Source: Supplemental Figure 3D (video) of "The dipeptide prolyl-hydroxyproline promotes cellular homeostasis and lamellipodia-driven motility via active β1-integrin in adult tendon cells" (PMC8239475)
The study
The authors give cultured adult mouse tendon cells small peptides derived from collagen, mainly the dipeptide prolyl-hydroxyproline (Pro-Hyp), and test what these do to cell behaviour.

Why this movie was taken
It is part of the time-lapse analysis of adult tenocytes, a cell line from the Achilles tendons of 10-to-12-week-old mice. Cells were cultured for 4 h without peptide, then given Pro-Hyp and followed for a further 11 h. The printed label reads "Untreated" in the first frame and "Pro-Hyp 200 µg/ml" in the last; by the methods, peptide was added at 4 h. One panel, transmitted light (10× objective, confocal microscope), greyscale, no fluorescent marker shown. Images were taken every 10 min at 37 °C and 5% CO2; the printed clock runs from 00:00 to 15:00 (hours:minutes). The file has 270 frames but only about 91 distinct ones, so images are repeated. Scale bar 100 µm.

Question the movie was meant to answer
Do the shape and movement of a tenocyte differ before and after Pro-Hyp is added, and if so, how?

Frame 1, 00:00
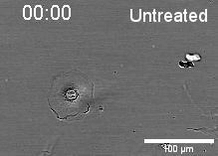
The tenocyte, the tendon fibroblast that makes and maintains the collagen matrix, is sitting on the dish fully spread and without a clear direction of travel. Its body forms a nearly round disc about 65-70 µm across, with the thick nuclear region near the centre and a very thin sheet of cytoplasm, the lamella, extending all around it. The cell has neither a single broad front nor a drawn-out tail, so it looks unpolarised. The rim toward the lower side has sharper, scalloped contrast, probably where the membrane is ruffling or folding up; one frame cannot show whether that edge is advancing or retracting.

In fibroblasts generally, Rac- and Arp2/3-driven actin assembly pushes the lamellipodium outward, integrin adhesions grip the substrate, and Rho-driven myosin contraction pulls up the rear. Net movement requires these activities to be segregated to opposite ends; when they are spread around the rim, the cell spreads but stays put.

Pro-Hyp is a collagen breakdown product, so it could plausibly act as a sign of matrix turnover. This cell is still untreated, and its next 4 h provide its own baseline for shape and movement. Neighbours are sparse, so contact with other cells should constrain it little for now.

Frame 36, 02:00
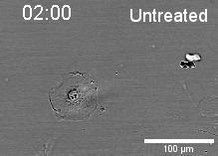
Without peptide, the tenocyte keeps its edge active but goes almost nowhere. Short, sharp-contrast folds come and go around the whole rim: on the lower edge at the start, on the upper and lateral edges by 00:20, on the lower edge again around 01:00-01:20, and now at the top and the lower left. This supports the earlier guess of ruffling and shows that the lower edge was not a lasting front.

Actin-driven protrusions are probably forming in many sectors, failing to hold onto the substrate, and folding back. With no sector dominating, their pushes largely cancel. The nucleus has shifted only about 3 µm in 2 h, and the disc has gained perhaps 5 µm on one side without growing a tail. The images are too far apart to tell whether ruffles travel along the rim or arise independently.

So the untreated baseline so far is a motile edge without stable polarity, rather than a quiescent cell.

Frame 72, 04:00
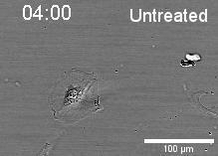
Still without peptide, the tenocyte is beginning to organise an internal axis, but it has not started to travel. From about 02:40 straight ridges appear beside the nucleus, and by 04:00 they are sharp, running obliquely from the lower-left rim toward the upper right. They are probably contractile actin bundles (stress fibres) or lamella folded under tension; transmitted light cannot separate these. The outline has become more angular, as expected if the cell is pulling between firmer adhesions at its corners.

Ruffling was strongest near the two ends of this axis around 03:00-03:20, then prominent at the lower-right corner by 04:00, so no lasting front has formed. The thick central region now looks broader and more granular, perhaps from organelles spreading around the nucleus or a slight focus change, yet its net displacement is only a few micrometres.

The baseline is therefore a nearly stationary cell already changing shape, so later elongation cannot automatically be credited to Pro-Hyp.

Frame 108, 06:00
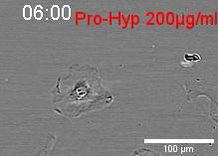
In the first two hours with Pro-Hyp, the tenocyte gains some asymmetry but still does not travel. The lower-right corner, already ruffling before treatment, pushes out about 7-8 µm relative to debris fixed on the dish, mostly by 05:00, and then holds; the whole field jumps about 10 µm at the addition, which makes the gain look larger than it is. The flank above it turns concave, while the lower margin hardly moves. Probably this corner has won firmer integrin adhesions, letting actin protrusion persist while myosin tension pulls the flank inward between anchor points.

Competition around the rim continues: a large fold on the upper-right edge at 04:20 shrinks and is almost gone by 05:00, while the opposite margin raises straight ridges at 04:50-05:00 and 05:30 and shorter folds by 06:00. A dark particle over the lamella moves inward from behind the corner at roughly 0.5 µm/min between 04:10 and 04:40, perhaps carried by rearward actin flow, though a vesicle or loose debris is possible. The earlier oblique ridges fade, and fainter streaks now run toward the extended corner, suggesting that the tension axis is turning. From 04:20 to 06:00 the nucleus shifts only about 5-6 µm.

The clearer nucleus, with its dark nucleoli, reflects a focus change around addition, so the granular centre at 04:00 was probably largely optical. Extension of an already active corner could be peptide action, medium disturbance or continuing drift in shape.

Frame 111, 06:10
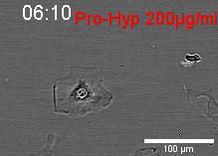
The tenocyte is still contesting its direction: in ten minutes the side opposite the extended corner becomes its most strongly folded edge. The separate short folds seen there at 06:00 are replaced by one nearly straight ridge, roughly 40 µm long, that bends around the lower-left corner. Actin protrusion is probably now coordinated along this whole sector, raising a continuous ruffle; a margin pulled taut between two adhesions and starting to fold back would look similar, and only its next movement can separate them.

The extended corner keeps its reach, but its compact fold thins out, consistent with a ruffle settling while the adhesions beneath hold. The upper margin changes from scalloped to straight and draws in by a few micrometres, probably under tension. The nucleus moves only 1-2 µm, so the cell has two active ends but no travel. Ridges like this can turn over within one interval, so it is not yet a lasting front or evidence of a Pro-Hyp effect.

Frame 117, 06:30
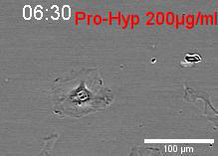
The tenocyte drops the coordinated ridge of 06:10 almost at once and returns to scattered, competing protrusions. By 06:20 the straight fold is gone, apart from a remnant at the lower-left corner, and new folds line the upper-right flank and extended corner. By 06:30 these have shortened, and small folds mark both left corners too. The faint left margin stays roughly in place or lies a few micrometres farther out. This favours a ruffle that flattened or was resorbed over a taut edge starting to retract, so the ridge was not a lasting front.

The thick region around the nucleus becomes more angular, with a point toward the upper margin and a faint streak toward the lower-left corner. Contractile bundles are probably pulling between the centre and peripheral adhesions, though a focus change may exaggerate this. The nucleus moves only about 3 µm and the extended corner holds its reach. More than two hours into Pro-Hyp, edge activity still resembles the untreated baseline.

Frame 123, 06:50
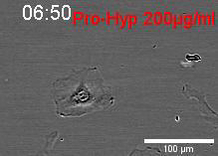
The tenocyte repeats the same short-lived effort on the side opposite its extended corner, then settles into a tauter outline without travelling. By 06:40 the left margin raises curved folds from the upper-left corner round to the lower edge, while folds on the upper-right flank disappear. Ten minutes later most left-side folds are gone. This side also raised straight folds around 04:50-05:00, 05:30 and 06:10, so this is the fourth burst in two hours, spaced about 30-40 minutes apart. The sector is probably prone to bursts of Rac-driven actin assembly that fail to hold onto the substrate; four bursts sampled every ten minutes are too few to call a rhythm.

By 06:50 the lower-left corner has drawn in roughly 5 µm, though the upper-left corner stays put, and the edges between corners look straighter. Myosin tension between anchored corners would explain this, although sharper focus may exaggerate the rim. The slight retraction qualifies the 06:30 reading: ruffle resorption and local pulling-in may both occur here.

Compact folds now mark the top and extended corners, but the latter gains no clear reach and the nucleus shifts only about 2 µm. Polarity remains unresolved.

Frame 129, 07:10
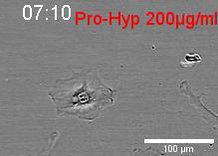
The tenocyte now pushes out in several sectors at once, so its outline becomes more star-shaped but its polarity stays split. By 07:00 the compact folds at the extended corner have given way to a nearly straight ridge about 20 µm long along the flank just above it. Ten minutes later the ridge has broken into two short folds, but this flank now lies several micrometres farther out. The corner has broadened into a blunt, two-pointed end with little added reach, probably because new adhesions hold some of the protruding lamella.

The lower margin bulges roughly 8-10 µm outward and the left margin forms a point about 7 µm beyond its earlier edge, while the lower-left folds disappear. This weakens the 06:50 picture of a tautening outline: the tension there was local or brief. Curved edges between points still suggest contractile pull between adhesions. The nucleus shifts only about 3 µm toward the lower bulge, so opposing protrusions still yield no clear travel three hours into Pro-Hyp.

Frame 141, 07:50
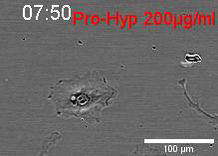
The tenocyte is now lining up its interior with its longer axis, although its rim still pushes in competing sectors. The pointed thick region that reached from the nucleus toward the upper margin flattens after 07:20, and by 07:50 streaks run mainly toward the extended corner. Probably the contractile bundles toward the top have released while those along the long axis hold; some of the contrast change may be focus.

The left part of the upper margin draws in about 10 µm by 07:40, step by step, consistent with sustained myosin pull rather than a flickering ruffle. Folds meanwhile jump from the upper-left edge to the lower margin, then to several corners, and a ridge about 20 µm long forms just behind the extended corner without adding clear reach. The nucleus shifts only about 3 µm.

A neighbour's process thins to a narrow strand with a small triangular end, so its lamella has retracted while this tenocyte remains broadly spread.

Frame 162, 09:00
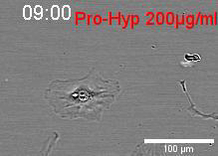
The tenocyte is stretching in both directions along its long axis while staying anchored at its corners, so it becomes more elongated but still has no single front. Edge folds peak at the extended corner and lower margin at 08:00, then move to the opposite left margin, which carries a ridge about 20 µm long by 08:30. This time the ridge is followed by advance: by 09:00 it has flattened and that margin lies roughly 7 µm farther out, probably as lamella that has gained adhesions. The extended end also gains about 4-5 µm after 08:30.

The upper margin holds a concave arc leading to a persistent point, as expected of contractile tension between stable adhesions. Streaks fan from the nucleus at 08:50 and by 09:00 run mainly toward the two ends, suggesting tension balanced between them. The nucleus shifts only about 4-5 µm, toward the upper margin.

Five hours into Pro-Hyp, length is about 110 µm and spreading outweighs travel. An untreated tenocyte filmed over the same hours in this study also lengthens a little, from about 90 to about 100 µm by this time, so ordinary shape drift could explain part of this.

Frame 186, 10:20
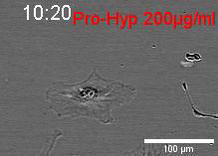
The tenocyte now favours one end: lamella at the extended end advances about 20 µm while the opposite margin stays within a few micrometres of its place. Folding is still strong on that opposite margin at 09:10, but it fades there. From 09:40 the strongest ruffles sit at the extended end, ending in a curved ridge at 10:00 that caps it. By 10:20 the ridge has flattened and the edge lies roughly 10 µm farther out, so these ruffles mark a sector that keeps its ground. Probably Rac-driven actin assembly is persisting there while new adhesions form.

The lower corner beside it shifts about 15 µm the same way, and the edges between corners become more concave, consistent with tension between adhesions. The nucleus follows by about 8 µm, its largest directed shift yet.

The rear has not released, so the cell is polarising and lengthening rather than migrating. The delay, over five hours after Pro-Hyp, fits a slow response or spontaneous symmetry breaking.

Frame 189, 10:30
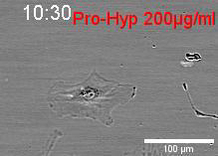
The tenocyte keeps its protrusive effort at the extended end, which raises a short, thick ridge about 15 µm long across its tip. Folds on the opposite side are sparse, apart from a spot near the lower-left corner. The tip gains almost no reach, but its upper shoulder fills out and the flank leading to it straightens, so the end becomes blunter. Probably actin assembly is lifting a ruffle while adhesions hold the recently gained lamella; a pause with the edge folding back would look similar.

The opposite margin draws in by roughly 3-5 µm, the first hint that this side may be yielding, although the edge is faint and one interval is not a rear release. The lower corner shifts about 4-5 µm outward, and clearer streaks run from the nucleus toward both ends, consistent with tension along the long axis. The nucleus moves only about 2 µm, so polarity strengthens slightly without clear travel.

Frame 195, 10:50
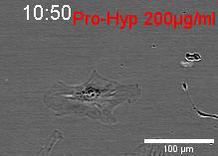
The tenocyte extends both ends of its long axis at once, so it gains length, from about 125 to 140 µm, rather than travelling. At the extended end, the thick ridge breaks into short folds by 10:40 and the tip reaches about 7 µm farther by 10:50, again a ruffle followed by advance. The opposite margin raises a ridge about 15 µm long at 10:40, which then flattens into a thin, rounded lamella roughly 8 µm beyond its 10:30 edge. The slight retraction there at 10:30 was therefore not the start of rear release, and that ridge-capped tip was not folding back.

The lower corner also swells into a blunt lobe after a brief fold. Between these protrusions the upper margin deepens into a concave arc, probably as myosin tension pulls between anchored corners. The nucleus shifts only about 3-4 µm toward the extended end. Both ends probably sustain actin assembly and new adhesion, which weakens the one-front reading.

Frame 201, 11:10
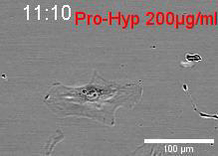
The tenocyte stops lengthening and instead widens its extended end, while tension sharpens the rest of its outline. By 11:00 compact folds gather at the tip with no added reach. Ten minutes later they have flattened into a thin, fan-like edge whose upper and lower shoulders lie roughly 6-7 µm farther out, again a ruffle followed by spreading, probably as actin assembly broadens along the edge and new adhesions hold it.

The opposite end keeps its reach, but its rounded lamella becomes angular, with a compact fold at the point, so it has stopped advancing without releasing. The lower lobe, blunt at 10:50, narrows to a corner between smooth concave edges. The upper projection keeps its tip but loses several micrometres of width on its left flank. Both changes suggest myosin pulling lamella in between adhesions that still grip.

Length stays near 140 µm and the nucleus moves only about 1 µm. One end again looks more front-like, but with the far end still anchored, there is no travel.

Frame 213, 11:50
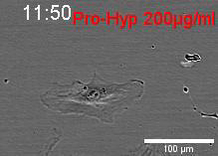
The tenocyte resumes lengthening from the end that had paused, and it starts protruding again from edges that tension had been holding concave. The compact fold at the end away from the extended tip is gone by 11:30, and by 11:40 a thin rounded lamella lies about 6 µm farther out. The stall at 11:10 was therefore a pause, and this end is still not behaving as a rear. The extended end gains only about 2 µm, but raises a curved ridge nearly 20 µm long on its upper shoulder by 11:50.

The bay between the extended end and the lower corner fills in by roughly 7 µm, and the corner blunts. The arc left of the upper projection bulges out by 11:40 and carries folds. Actin assembly probably overcame local myosin tension in both places, perhaps as contractile edge bundles loosened. The lower-left margin meanwhile draws in by about 5 µm.

Length reaches nearly 150 µm while the nucleus shifts only about 2 µm, so nearly eight hours into Pro-Hyp the cell is elongating in place.

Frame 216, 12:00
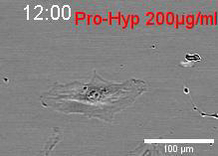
The tenocyte holds its length near 150 µm and narrows its extended end, so protrusion there turns into a point rather than a wider fan. The long curved ridge on the upper shoulder breaks into short folds and the tip lies about 3-4 µm farther out, a small gain. The lower shoulder draws in by roughly 8-10 µm, leaving a nearly straight flank with a compact fold near the tip. Probably the newest lamella there lacked firm adhesions, so myosin tension pulled it back while the upper part kept its grip; this shows that the widening seen at 11:10 was not stable.

The opposite end changes its rounded thin edge for a compact fold, without added reach or release, as it did at its earlier pause. The folds left of the upper projection disappear, and the lower corner draws in by a few micrometres. With the nucleus essentially still, the cell is becoming more spindle-like between two anchored ends, eight hours into Pro-Hyp.

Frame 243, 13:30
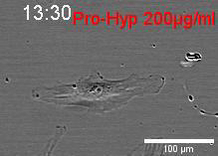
The tenocyte now lengthens strongly at both ends while giving up its side projections, and so becomes a true spindle. Length rises from about 150 to 190 µm; the extended end gains roughly 24 µm and the opposite end about 13 µm. The extended end advances in repeated small steps, with dark ridges capping it at 12:10, 12:40 and 13:10, and becomes a long, blunt process, so its pointed shape at 12:00 was brief. Probably each burst of actin assembly is now followed by adhesion that holds the new lamella.

The lower corner draws in gradually by 13-15 µm and is rounded by 13:30. The upper projection keeps its point until 13:20, then shortens to a fold. Lateral adhesions are probably releasing under myosin tension, and streaks align with the long axis. Meanwhile a neighbour's thin, beaded process pulls its swollen tip back by about 11 µm, so that cell is withdrawing while this one extends.

The nucleus shifts only about 7 µm, and neither end has released. The cell has bipolar polarity without clear migration. An untreated tenocyte filmed over the same hours is only about 115 µm long by this time, which fits a peptide effect, but one cell of each kind cannot credit the elongation to Pro-Hyp.

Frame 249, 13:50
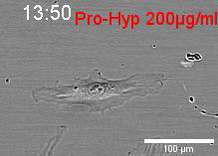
The tenocyte pauses its lengthening at about 190 µm and reworks its edges while staying a spindle. At the extended end, the ridge that capped the tip is gone by 13:40 and the lower shoulder draws in, leaving a tapered end with perhaps 2-4 µm of added reach. By 13:50 a short fold lies just behind the tip, so the newest lamella on that side was probably poorly anchored and is being pulled back by myosin. The opposite end keeps its place while its spots merge into a curved ridge about 13 µm long, so neither end is releasing as a rear.

The upper projection points out again by about 5 µm at 13:40, so the collapse noted at 13:30 was only partial or temporary. Small spikes appear on the lower corner and upper-left flank by 13:50; they could be filopodia or retraction fibres still stuck to the substrate. Sideways protrusion is therefore reduced but not abolished. The nucleus shifts only about 2 µm, so there is still no travel.

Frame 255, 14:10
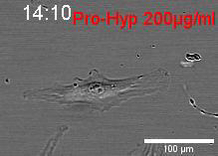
The tenocyte resumes lengthening, this time mainly from the end opposite the extended tip, and remains a spindle anchored at both ends. The ridge seen there at 13:50 gives way to roughly 12 µm of advance, mostly by 14:00, and that end narrows to a point. Probably a narrow sector keeps protruding and gains adhesions while its flanks are drawn in. Total length reaches about 205 µm.

The extended end gains only a few micrometres of reach but changes from tapered to flared: ridges cap it at 14:00, then flatten into a thin, rounded lamella that refills the lower shoulder. The pull-back there at 13:50 was therefore temporary.

Curved folds persist on the upper projection and form on the flank beside it. The spike on the lower corner lengthens slightly at 14:00 and is gone by 14:10, which favours a filopodium over a retraction fibre. The nucleus moves about 1 µm, so the cell is elongating without migrating.

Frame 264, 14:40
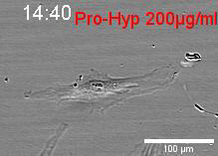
The tenocyte keeps elongating, with the gain switching back to the extended end. Dark ridges line its upper corner at 14:20, with little added reach. By 14:30 they have flattened and the thin edge lies about 10 µm farther out, bringing total length to about 215-220 µm. By 14:40 new folds sit on the lower side of this end, while its reach holds. The repeated sequence of ruffle, then spreading, fits bursts of actin assembly followed by adhesion.

The opposite end keeps its place but narrows to a thin strand ending in a compact fold. Its flanks are probably being pulled in around a surviving adhesion. It looks more tail-like, but it has not released.

The upper projection keeps its height and its ruffles shrink or move to its flanks, while spikes reappear on the lower corner, so sideways activity persists. The nucleus shifts only about 2-3 µm: more than ten hours into Pro-Hyp, the cell is still stretching rather than migrating.

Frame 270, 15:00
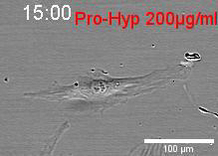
The tenocyte makes one more strong advance from its extended end, so the movie closes with the cell still lengthening between two anchored ends. A dark ridge caps that end by 14:50 after a gain of 6 µm or more. By 15:00 the ridge has flattened into a thin, rounded lamella about 9 µm farther out, probably newly adhered and now lying beside a clump of debris on the dish; total length is about 240 µm. The opposite end loses its compact fold but holds its reach as a fine point, so its tail-like shape at 14:40 has not led to release.

Folds still shift over the upper projection, and the spikes on the lower corner lengthen, then mostly disappear. The nucleus moves only about 3-4 µm.

Over 15 h, a nearly round, unpolarised disc became a bipolar spindle, with most elongation several hours after Pro-Hyp. Ruffling was present throughout; what changed was that protrusions at two ends lasted. An untreated tenocyte filmed for the same 15 h lengthened only from about 90 to 115 µm, so the difference is suggestive, but one cell of each kind, unlike from the start, cannot show that the peptide caused it.

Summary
A tenocyte moves or changes shape by balancing three processes: actin-driven protrusion at its edge, adhesion to the dish, and myosin contraction. These molecules are inferred, since nothing is labelled. Untreated (00:00-04:00), the cell is a round disc about 65-75 µm across; ruffles appear all around its rim without a lasting front, and its outline is already turning angular by 04:00. For the first hours after Pro-Hyp this competition continues, with length about 90 µm at 06:30. From about 09:00 ruffles at the ends of one axis are increasingly followed by lasting advance: length reaches about 110 µm at 09:00, 125 µm at 10:20, 155 µm at 12:00 and 240 µm at 15:00, roughly 22 µm/h over the last six hours. Side projections shrink and internal streaks align with the axis, giving a bipolar spindle. Relative to debris on the dish, the nucleus shifts about 33 µm net; the whole field also jumps about 10 µm when peptide is added, which is not cell movement. My frame-by-frame notes called this "no travel"; it is better described as slow forward drift, with the far end never releasing.

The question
Partly answered. Shape clearly differs: a round, unpolarised cell (00:00) becomes angular and somewhat lengthened (06:30), star-shaped (10:20), and finally a long spindle (12:00, 15:00). Movement differs less. The edge ruffles throughout, but protrusions persist at two ends later on; the nucleus moves only a few micrometres before treatment, then drifts at about 3 µm/h, mostly after 09:00. The opposite end grows outward rather than retracting, so this is elongation with slow forward displacement, not full migration. The study's untreated tenocyte (Supplemental Figure 3B) shows the same focus change at 04:10 but lengthens only from about 90 to 115 µm in 15 h, with little net nuclear movement. That fits a peptide effect. It is still one cell of each kind; three other Pro-Hyp cells (3A, 3C, 3E), already larger or differently shaped at the start, did not turn from disc to spindle; and here shape change began before 04:00 while most elongation came over five hours after addition.

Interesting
1. The nucleus stays near the midpoint of the lengthening cell, although one end grows far more (06:30, 12:00; by 15:00 it lies slightly behind the midpoint). Balanced pulling through actin or microtubules could centre it. The position is fairly certain, the mechanism a guess. Test: label nucleus and cytoskeleton, then inhibit myosin or dynein, or disrupt LINC complexes.

2. Early ruffles vanish, whereas later ones often precede advance. The side opposite the first extended corner raised folds at 04:50, 05:30, 06:10 and 06:40 that gained no lasting ground, but its 08:30 ridge was followed by about 7 µm of advance. Adhesion lifetime, rather than actin assembly, may limit elongation. Moderately sure of the sequence, unsure of the cause. Test: image paxillin and LifeAct faster, with and without Pro-Hyp, on different collagen densities.

3. The neighbour's process goes from a flat lamella (06:30) to a strand (08:00, 10:20), then a beaded thread with a swollen tip (from about 11:20), and withdraws until 15:00. Beading may reflect membrane tension or loss of cytoskeletal support as it retracts. The pale line at that place at 00:00 is not an older track: the movie's time average has been subtracted, so the later process leaves a reversed imprint in frames where it is absent. Sequence certain, cause a guess. Test: label membrane, actin and microtubules during retraction.

